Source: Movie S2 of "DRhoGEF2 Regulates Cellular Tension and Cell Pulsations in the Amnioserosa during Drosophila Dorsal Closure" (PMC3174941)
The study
The authors reduce or raise DRhoGEF2 activity in Drosophila embryos and use live imaging, laser ablation and staining to test what it does in the amnioserosa, the single layer of polygonal cells covering the dorsal side of the embryo before the lateral epidermis closes over it.

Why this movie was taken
It is the reduced-function condition, to be compared with matching movies of wild-type and DRhoGEF2-overexpressing embryos. The embryo is a DRhoGEF2 maternal mutant (allele l(2)04291; germline clones with paternal rescue, so function is reduced) at an early stage of dorsal closure (the cell analysis used stage 13). Ubi-DECadherin-GFP, shown in greyscale, marks cell outlines. Single panel, time-lapse confocal, probably projected Z-sections. One frame every 30 s, 75 frames, 0 to 37 min (clock printed in minutes). No scale bar is visible in the first and last frames.

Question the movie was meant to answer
How do the outlines and apical areas of amnioserosa cells behave over time when DRhoGEF2 function is reduced?

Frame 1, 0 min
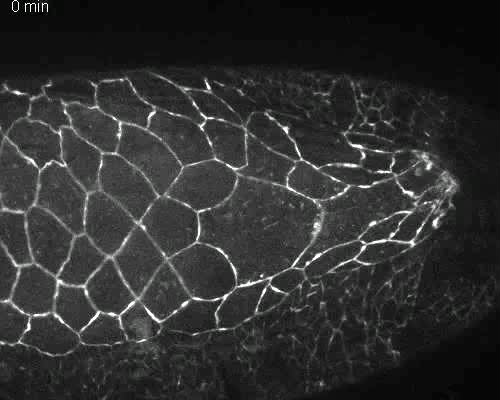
The amnioserosa, a single layer of large, flat cells, still covers the dorsal side of this embryo, tapering to a canthus between the two flanks of small, tightly packed epidermal cells. E-cadherin-GFP marks the adherens junctions that join these cells and outlines each apical surface. In normal closure, actomyosin pulls on these junctions from the apical cortex. The cells' apical areas pulse over a few minutes, then shrink for good, helping an actin cable in the epidermal leading edge draw the flanks together. DRhoGEF2 activates Rho1, which promotes myosin II contraction through Rho kinase, so the movie probes how cells pulse and shrink when that input is weak but not absent.

At the start, the sheet is continuous and its cells are broad, so any loss of contractility has not broken adhesion. Most junctions are straight or gently curved, with a few kinks near the margins, and the border with the epidermis is still scalloped, consistent with early closure. Apical areas are very uneven: one cell near the canthus is more than four times larger than the typical cell, and its neighbours bulge into it. That cell may be relaxed, pulled open by its neighbours, or simply have formed large; the authors describe some enlarged amnioserosa cells in this mutant already during germ-band retraction. A single frame cannot distinguish these, or tell whether any cell is pulsing.

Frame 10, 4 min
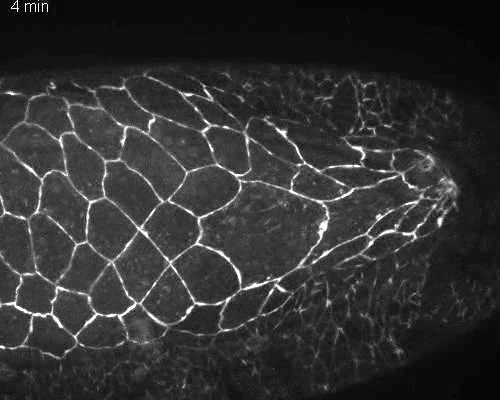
Several amnioserosa cells contract with DRhoGEF2 function reduced, mostly in the later part of the interval. Near one flank, a cell loses about a third of its apical area between 2 and 4 min and its junctions crinkle. The neighbour it borders narrows by about a fifth at first, then widens as this cell shrinks. Because the two share junctions, one cell's contraction can stretch the other. Two other cells of the same flank and a border cell on the opposite flank each lose a fifth to a quarter of their area over the same two minutes, so the contractions are scattered but overlap in time. The crinkling suggests that apical area fell faster than junction length, leaving slack E-cadherin belts. A medial actomyosin contraction would do this, perhaps driven by residual DRhoGEF2 or another Rho activator, but neighbours compressing a slack cell could too; without a myosin marker, the two look alike.

Many central cells barely change, and the very large cell near the canthus stays broad, with only a new bend in one junction. The sheet has made no clear progress toward closure, and four minutes is too short to show a full pulse cycle or measure its amplitude against wild type.

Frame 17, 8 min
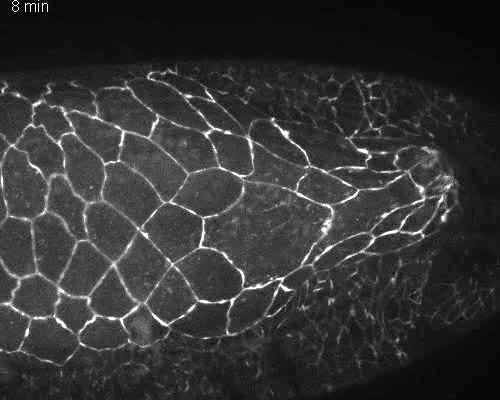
A cell that had contracted near one flank now relaxes, so at least some amnioserosa cells still pulse reversibly when DRhoGEF2 function is reduced. It regains apical area and its junctions smooth out, while the neighbour it borders becomes smaller. Tension passing between them through their shared junctions would explain this exchange.

The contracting cells have changed, and they are no longer only marginal. Toward the opposite flank, a cell near the border and the mid-sheet cell beside it lose about a quarter and a third of their area, and their junctions turn wavy while the next cell along widens. A cell beside the giant one shrinks by about a seventh and recovers half of that within the interval. Medial actomyosin outpacing the shortening of the E-cadherin belt could do this, although passive compression remains possible. Several other central cells stay nearly static.

The giant cell keeps its broad apex, and its junction facing the canthus stays bent, with bright E-cadherin clumps. No net closure is evident: contraction in some cells is offset by expansion in others.

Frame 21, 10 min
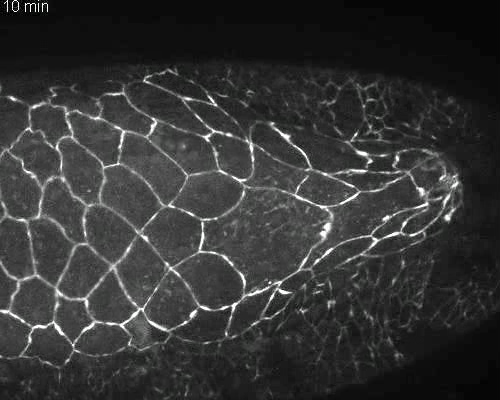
A cell close to the epidermal border, one of the flank that was contracting at the last time point, regains apical area, so its pulse looks reversible too. Its apex lengthens toward the border and its kinked side junction smooths, mostly in the second half of the interval. At the same time, the adjoining marginal cell loses more than a quarter of its area and its edges become more angular and wavy. On the opposite flank, a marginal cell shrinks by a similar amount.

This reciprocity fits local pulling through shared E-cadherin junctions, with residual Rho1-driven myosin perhaps powering the shrinking cells. The outlines alone cannot tell active contraction from compression by a neighbour.

The mid-sheet cell that had shrunk by about a third starts to re-expand, so reversible pulsing extends beyond the margins. Most other central cells keep their areas and nearly straight junctions. The giant cell stays broad. Its apex carries faint E-cadherin streaks, possibly membrane folds or slack surface, but there is no clear sign that it is constricting. The flanks have not clearly moved closer together.

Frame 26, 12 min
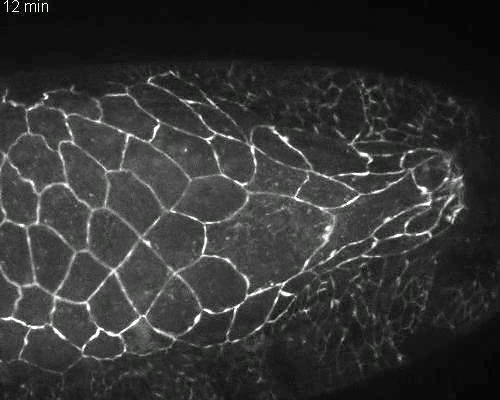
A marginal amnioserosa cell loses over a third of its area while the small, hazy cell beside it re-expands, another reciprocal exchange along shared junctions. The contracting cell narrows over about two minutes, and its junctions facing the sheet's interior kink and brighten. Its hazy neighbour widens over the same period and its diffuse apical E-cadherin signal thins, as expected if compacted apical membrane spreads out again. The marginal cell on the other side broadens, and two interior neighbours extend toward the shrinking apex.

Area lost by one cell is thus taken up on several sides, which favours an active pull from within it over compression, perhaps by residual Rho1-driven myosin. Only a myosin marker could confirm that. A second cell of this flank loses about a quarter of its area over the same interval. On the opposite flank, a crinkled cell becomes larger and rounder.

The mid-sheet cell that had shrunk now recovers its original area, completing a pulse of about eight minutes, slower than those at the margin. Most other central cells hold their shapes. The giant cell stays broad, with apical streaks still visible, and the flanks are no closer, so these pulses are still not producing net shrinkage.

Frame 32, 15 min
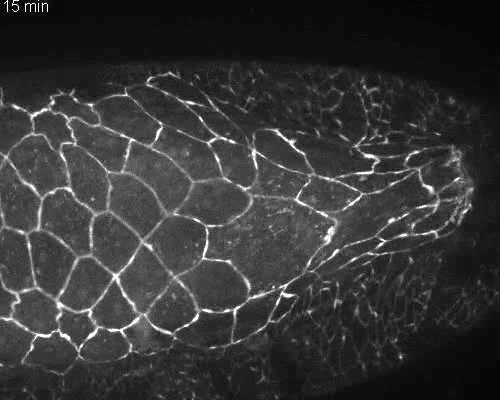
The contraction near one flank passes from one amnioserosa cell to its neighbours. The marginal cell that was narrowing at the last time point widens and rounds out again, so its pulse is reversible. Two neighbours on its interior side lose apical area, one by a third from early in the interval, the other by about a fifth, most clearly from the middle, and its junctions turn wavy. On the opposite flank, two adjoining border cells compact together and their edges crinkle, while the cells beside and beneath them broaden. The interior one of these straightens its formerly wavy junction, as expected if the shrinking pair stretches it.

Neighbouring cells can therefore contract in concert as well as in alternation. Residual Rho1-driven myosin may power these pulses, with slack junctions recording area lost faster than perimeter.

Most deeper central cells change little, and the giant cell stays broad. The long cell beside the canthus lengthens slightly as the canthus shifts outward, and the flanks come no closer. Pulsing persists, but the sheet still shows no net shrinkage.

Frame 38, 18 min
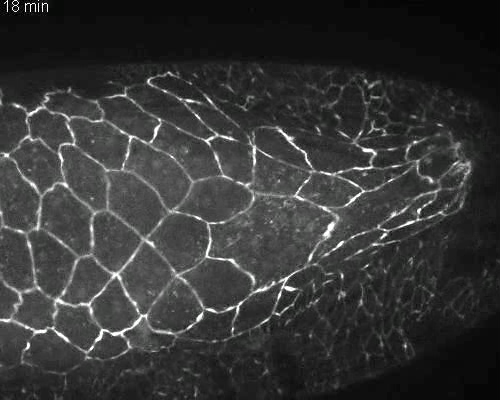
Amnioserosa pulses change phase on both flanks. The pair of border cells that had compacted regains area, the outer one most clearly, so their joint contraction was reversible. The interior neighbour they had stretched now narrows and its junctions turn wavy. On the opposite flank, a small, crinkled cell opens out by about half while the rounded cell beside it shrinks by over a third, mostly from the middle of the interval. Their shared junctions bend and brighten, consistent with E-cadherin packed into a slackening belt. Cells stretched in one phase and contracting in the next fit mechanical coupling, perhaps stretch triggering residual Rho1-driven myosin, though passive recoil could contribute.

At the canthus, the rounded end becomes narrower and more pointed, and the slender cells along one flank compress into tighter strips as that border moves slightly inward. This may be the first local sign of closure, but tilt or focus could produce a shift this small. The giant cell still has its clumped junction, but it has lost about an eighth of its starting area, too gradually to stand out in any one interval. Most deeper cells remain nearly static.

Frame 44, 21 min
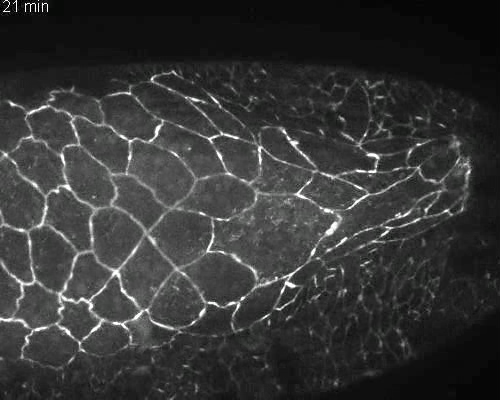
A deep central amnioserosa cell loses about a third of its apical area within two minutes, one of the strongest contractions in the sheet, so pulsing under reduced DRhoGEF2 is clearly not confined to the margins. Its side junctions, nearly straight at first, bow and turn wavy as neighbours on both sides enlarge and bulge into it. This could be its own medial actomyosin pulling, or the neighbours pressing on a slack cell; the bending shows only that its junctions are not under enough tension to stay straight. The mid-sheet cell that had pulsed earlier also begins to shrink again.

Near one flank, an interior cell loses about a quarter of its area, mostly early in the interval. Its junctions crumple, and the border cells below it round out and enlarge. The adjoining cell toward the canthus follows with less area and a zigzag side, so contraction is again shared between neighbours, perhaps through residual Rho1-driven myosin.

The giant cell is still by far the largest, but its area has slipped to about four-fifths of the starting value while its apical E-cadherin streaks strengthen. Apical membrane gathering as the cell slowly narrows could explain both. The flanks have not clearly advanced, so the earlier canthus narrowing still lacks support as closure.

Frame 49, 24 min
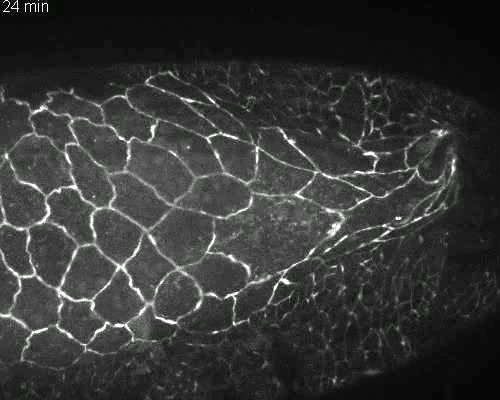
A block of central amnioserosa cells now contracts together, so with reduced DRhoGEF2 coordinated shrinkage can reach the middle of the sheet. The rounded cell, two of its interior neighbours and two cells deeper in the sheet each lose about a sixth to a quarter of their area, most clearly late in the interval. Meanwhile the central cell that had turned wavy regains part of its lost area and its side junctions straighten, so its contraction is reversible. Near one flank, the crumpled interior cell, its contracting neighbour and the cells around them also expand, so area lost by one group is taken up by the next.

The rounded cell keeps a convex outline as it shrinks, with bright, thickened E-cadherin at its base, and the border cell beside it spreads into the space. An interior cell's side junction turns wavy as a re-expanding cell presses toward it. The rounded cell's own medial actomyosin may be pulling, since compression alone would more likely dent it.

The canthus moves inward and the slender cells along one flank pack more tightly, giving some support to the earlier suggestion of local closure. Because the canthus had also shifted outward before, tissue movement or tilt remains possible. The giant cell remains streaked and broad, and relaxation offsets most of the contraction across the sheet.

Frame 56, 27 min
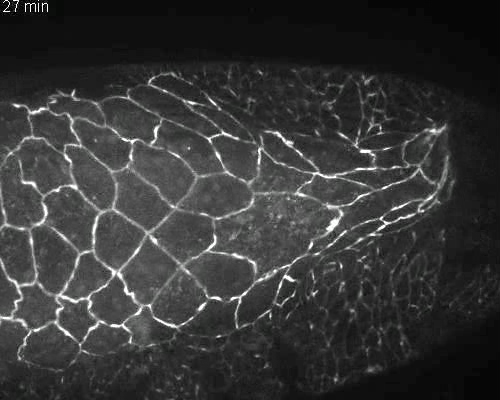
A cluster of amnioserosa cells near one flank loses apical area together, so coupled contraction persists with reduced DRhoGEF2. Two cells close to the border shrink by about a fifth and an interior neighbour by about a third, and their shared junctions turn most jagged in the last minute or so. The next tier of interior cells, which had contracted at the last time point, re-expands toward the cluster, with once-wavy sides pulled straight. This pattern fits active pulling by residual Rho1-driven myosin better than squeezing by neighbours, though junction shape alone cannot prove it.

The rounded cell that had been shrinking also re-expands and becomes angular. Its junctions straighten and its E-cadherin border with the expanding interior neighbour thins, as expected if that boundary is being stretched.

Elsewhere, one interior cell narrows as a neighbour bulges into it, and a cell on the opposite border crumples. The canthus shifts inward again, strengthening the case for slight local closure, although tilt remains possible. The giant cell itself contracts by about a sixth over roughly two minutes and regains only part of it, leaving it more than a fifth smaller than at the start. It therefore does shrink, stepwise, while its apical streaks persist.

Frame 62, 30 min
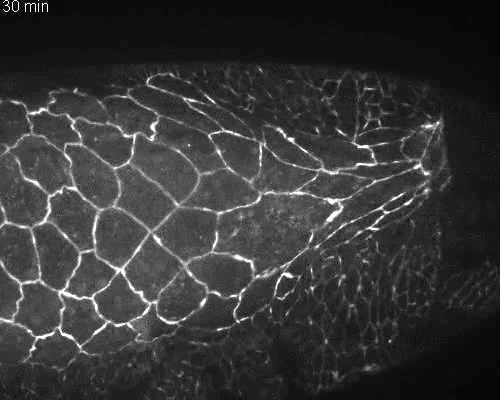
The contracting cluster near one flank now lets go, so this joint pulse is reversible too. The two near-border cells regain area first and their interior neighbour follows in the second half of the interval, and their jagged junctions smooth. A border cell beside them loses nearly a third of its area and its outer edge crinkles. Farther along, the rounded cell and its neighbour toward the canthus shrink together, the rounded cell's once-straight side junction bowing outward. On the opposite flank, a border cell contracts by more than a quarter and begins to reopen, as nearby junctions turn wavy. Shrinkage is still traded between groups of neighbours, perhaps through local, residual Rho1-driven myosin.

The canthus pulls inward again, mostly late in the interval, and the slender cells along one flank straighten and pack more tightly. Repeated movement in one direction makes slight local closure likely, though part of the rim's E-cadherin fades, so tilt or focus may exaggerate it.

The giant cell stays streaked and starts to shrink again after its partial rebound; one corner is pushed in by a neighbour and its adjoining edge brightens.

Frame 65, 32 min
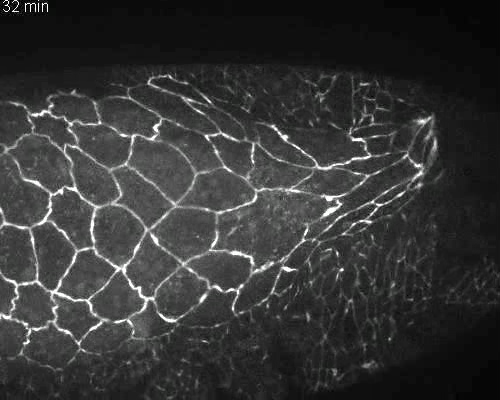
Amnioserosa cells keep trading apical area in local pulses, and the most active group is again near one flank. Two neighbouring cells there lose area and their junctions turn jagged, while the interior cell beside them steadily widens and a border cell next to them spreads. On the opposite flank, a small crinkled cell compacts further as another border cell broadens. An interior cell nearer the canthus narrows, one side turning wavy. Residual Rho1-driven myosin could power these contractions, with area passing between cells through shared E-cadherin junctions; outlines alone cannot exclude compression.

The canthus again moves inward, and the slender cells beside it shorten and look less tightly stacked, so the tissue is probably shortening at this end. However, both flanks near the canthus shift in the same direction, so embryo roll may account for part of the closure inferred earlier.

The giant cell takes another step down, losing about a tenth of its area as its border edge shifts inward. It is now about a third smaller than at the start, so its shrinkage is sustained even though it pauses and partly rebounds between steps. Its streaks and clumped junction persist.

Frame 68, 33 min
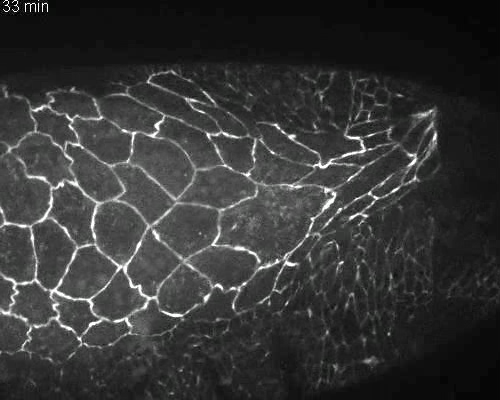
The giant cell's long-buckled junction facing the canthus finally comes under tension. Its hooked, E-cadherin-rich fold persists for most of the interval, then opens into a nearly straight edge in the last half-minute. The bright clumps therefore probably held surplus junction that can be pulled out. Pull from the slender cells or from the giant cell itself could do this. Its apical E-cadherin haze gathers toward the middle and a neighbour bulges in from one side, yet its area holds steady, so this straightening is not simply the result of a new step of constriction.

Elsewhere, pulsing continues. A rounded interior cell turns jagged along one side as the cell next to it extends toward it, and border cells on one flank lose area, perhaps through residual Rho1-driven myosin.

The canthus stops advancing and edges back outward. One flank moves inward while the other shifts slightly outward, so roll or tilt explains this better than closure, and the earlier inference of local closure should be held more loosely.

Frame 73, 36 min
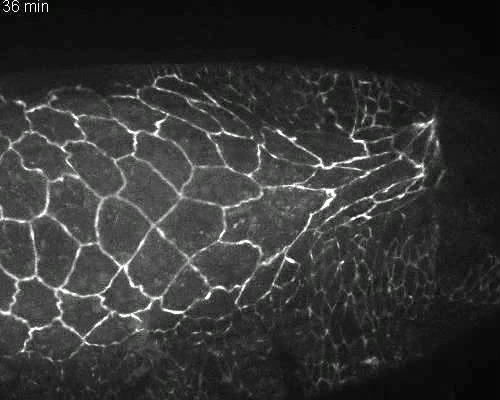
The giant cell makes its sharpest contraction yet. It first widens a little, then loses about a quarter of its area within a minute or so, ending about a fifth smaller than at the last time point, as its edges draw in. Its apical haze weakens to scattered spots, so the loss is not simply membrane bunching. An E-cadherin clump persists at its canthus-facing corner, so the earlier straightening left some surplus junction in place. Active constriction and squeezing by its expanding neighbours remain hard to separate.

Elsewhere, amnioserosa cells still trade apical area with reduced DRhoGEF2, and the exchange includes a central pair. One broad cell loses about a quarter of its area as its interior neighbour widens by about a fifth, and their shared junction stays nearly straight. Near one flank, two rounded cells also lose about a quarter, one turning jagged and the other angular, while adjoining cells spread. On the opposite flank, a small crinkled cell reopens as the cell beside it narrows. Residual Rho1-driven myosin could drive this, but outlines cannot exclude passive compression.

One flank shifts inward near the canthus, whose tip fades and tilts, so roll or focus remains a rival to slight local closure. Over 36 minutes, most cells have pulsed without lasting loss, whereas the giant cell has lost over two-fifths of its area.

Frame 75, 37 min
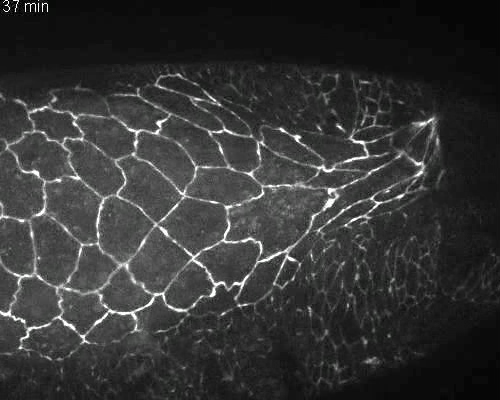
Amnioserosa cells are still exchanging apical area in the final minute. Near one flank, two rounded cells that had been shrinking start to re-expand and their lower edges smooth into arcs, so those contractions look reversible as well. The cell beside one of them, toward the canthus, loses about a seventh of its area, its shared side turning wavy and its base zigzagging. It may be contracting itself, or the re-expanding neighbour may be pushing on slack junctions. Toward the opposite flank, a small crinkled cell narrows again while an adjoining interior cell spreads. Residual Rho1-driven myosin remains a possible source, though unproven.

The giant cell holds its newly reduced area. Its apical E-cadherin haze becomes diffuse again and the clump at its canthus-facing corner thickens, so this surface pattern fluctuates on its own schedule and does not track constriction closely.

The canthus barely moves. Over 37 minutes, most of these cells pulse reversibly and exchange area locally, with little net loss; the giant cell near the canthus is the clear exception, ending more than two-fifths smaller. Whether reduced DRhoGEF2 weakens or slows the pulses needs measurement against wild type.

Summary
The amnioserosa is a continuous sheet of cells joined by E-cadherin junctions, so area lost by one cell is taken up by others. Medial actomyosin activated by Rho1 is known from other work to drive such pulses. What drives them here is open: in the authors' movie of this mutant with labelled myosin, bright spots stay scattered and no coalescence is reported over 13 min. Residual DRhoGEF2, another activator, or passive coupling could contribute. At 0 min the cells are broad and mostly smooth-edged. From 4 min, cells near the flanks contract and crinkle, then relax. A mid-sheet cell shrinks by about a third by 8 min and recovers by 12 min; a deeper one does the same at 21 min and partly recovers by 24 min. Clusters contract together at 15, 24 and 27 min, then release. Area changes in adjoining cells are opposed in about half the pairs and matched in the rest, so reciprocal exchange is common but not a rule.

The giant cell shrinks in steps with partial rebounds, losing about 43% of its area by 37 min. The long cell between it and the canthus first lengthens, then narrows to a strip. The other cells followed together lose only about 1%. The canthus first shifts outward, then inward after 21 min, one flank advances locally, and the mid-sheet width falls by about 6%. The sheet drifts toward one flank until about 16 min and then mostly returns, so roll could exaggerate closure at the canthus, but it is unlikely to explain the giant cell's loss.

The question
With reduced DRhoGEF2, cell outlines remain continuous and apical areas still fluctuate reversibly. Junctions turn wavy during contraction and smooth on re-expansion (4 to 8, 15 to 18, 21 to 24 and 27 to 30 min). Pulses repeat every 5 to 7 min in most cells near the flanks, with swings similar to wild type, and about every 7 to 11 min in central cells, where many swings are smaller. In the matching wild-type movie, about ten well-outlined cells repeat every 3.5 to 6 min. Contractility is therefore not abolished, but the pulses look slower, most clearly in the middle of the sheet. This compares one embryo of each kind, so more embryos are needed. Most cells show no sustained shrinkage; the giant cell does.

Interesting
1. The giant cell shrinks while its apical E-cadherin haze persists and its junctional clump ends up at a corner. It was probably large before closure, since the authors describe enlarged amnioserosa cells in this mutant during germ-band retraction. It might be multinucleate, because RhoGEF2 mutants have missing or regressing furrows during cellularisation (PMC4825652), or it might be preparing to leave the sheet. The shrinkage is fairly certain; its cause is speculative. Nuclear and membrane markers, followed for longer, would test this.

2. Three central junctions meet at apparently four-way vertices that persist from 0 to 37 min, while one nearer the flank separates slightly, so cells there deform with little visible neighbour exchange. The amnioserosa is reported to close without neighbour changes in other work (PMC10775355), so this need not be a mutant effect. I am moderately sure; short junctions may be unresolved. Higher-resolution imaging and laser ablation would help.

3. Contraction sometimes follows stretching by a neighbour, as at 15 to 18 min. Stretch may trigger contraction, or the cell may simply recoil. Confidence is low. Myosin imaging with cross-correlated area traces, plus ablation of the stretching cell, could separate these.

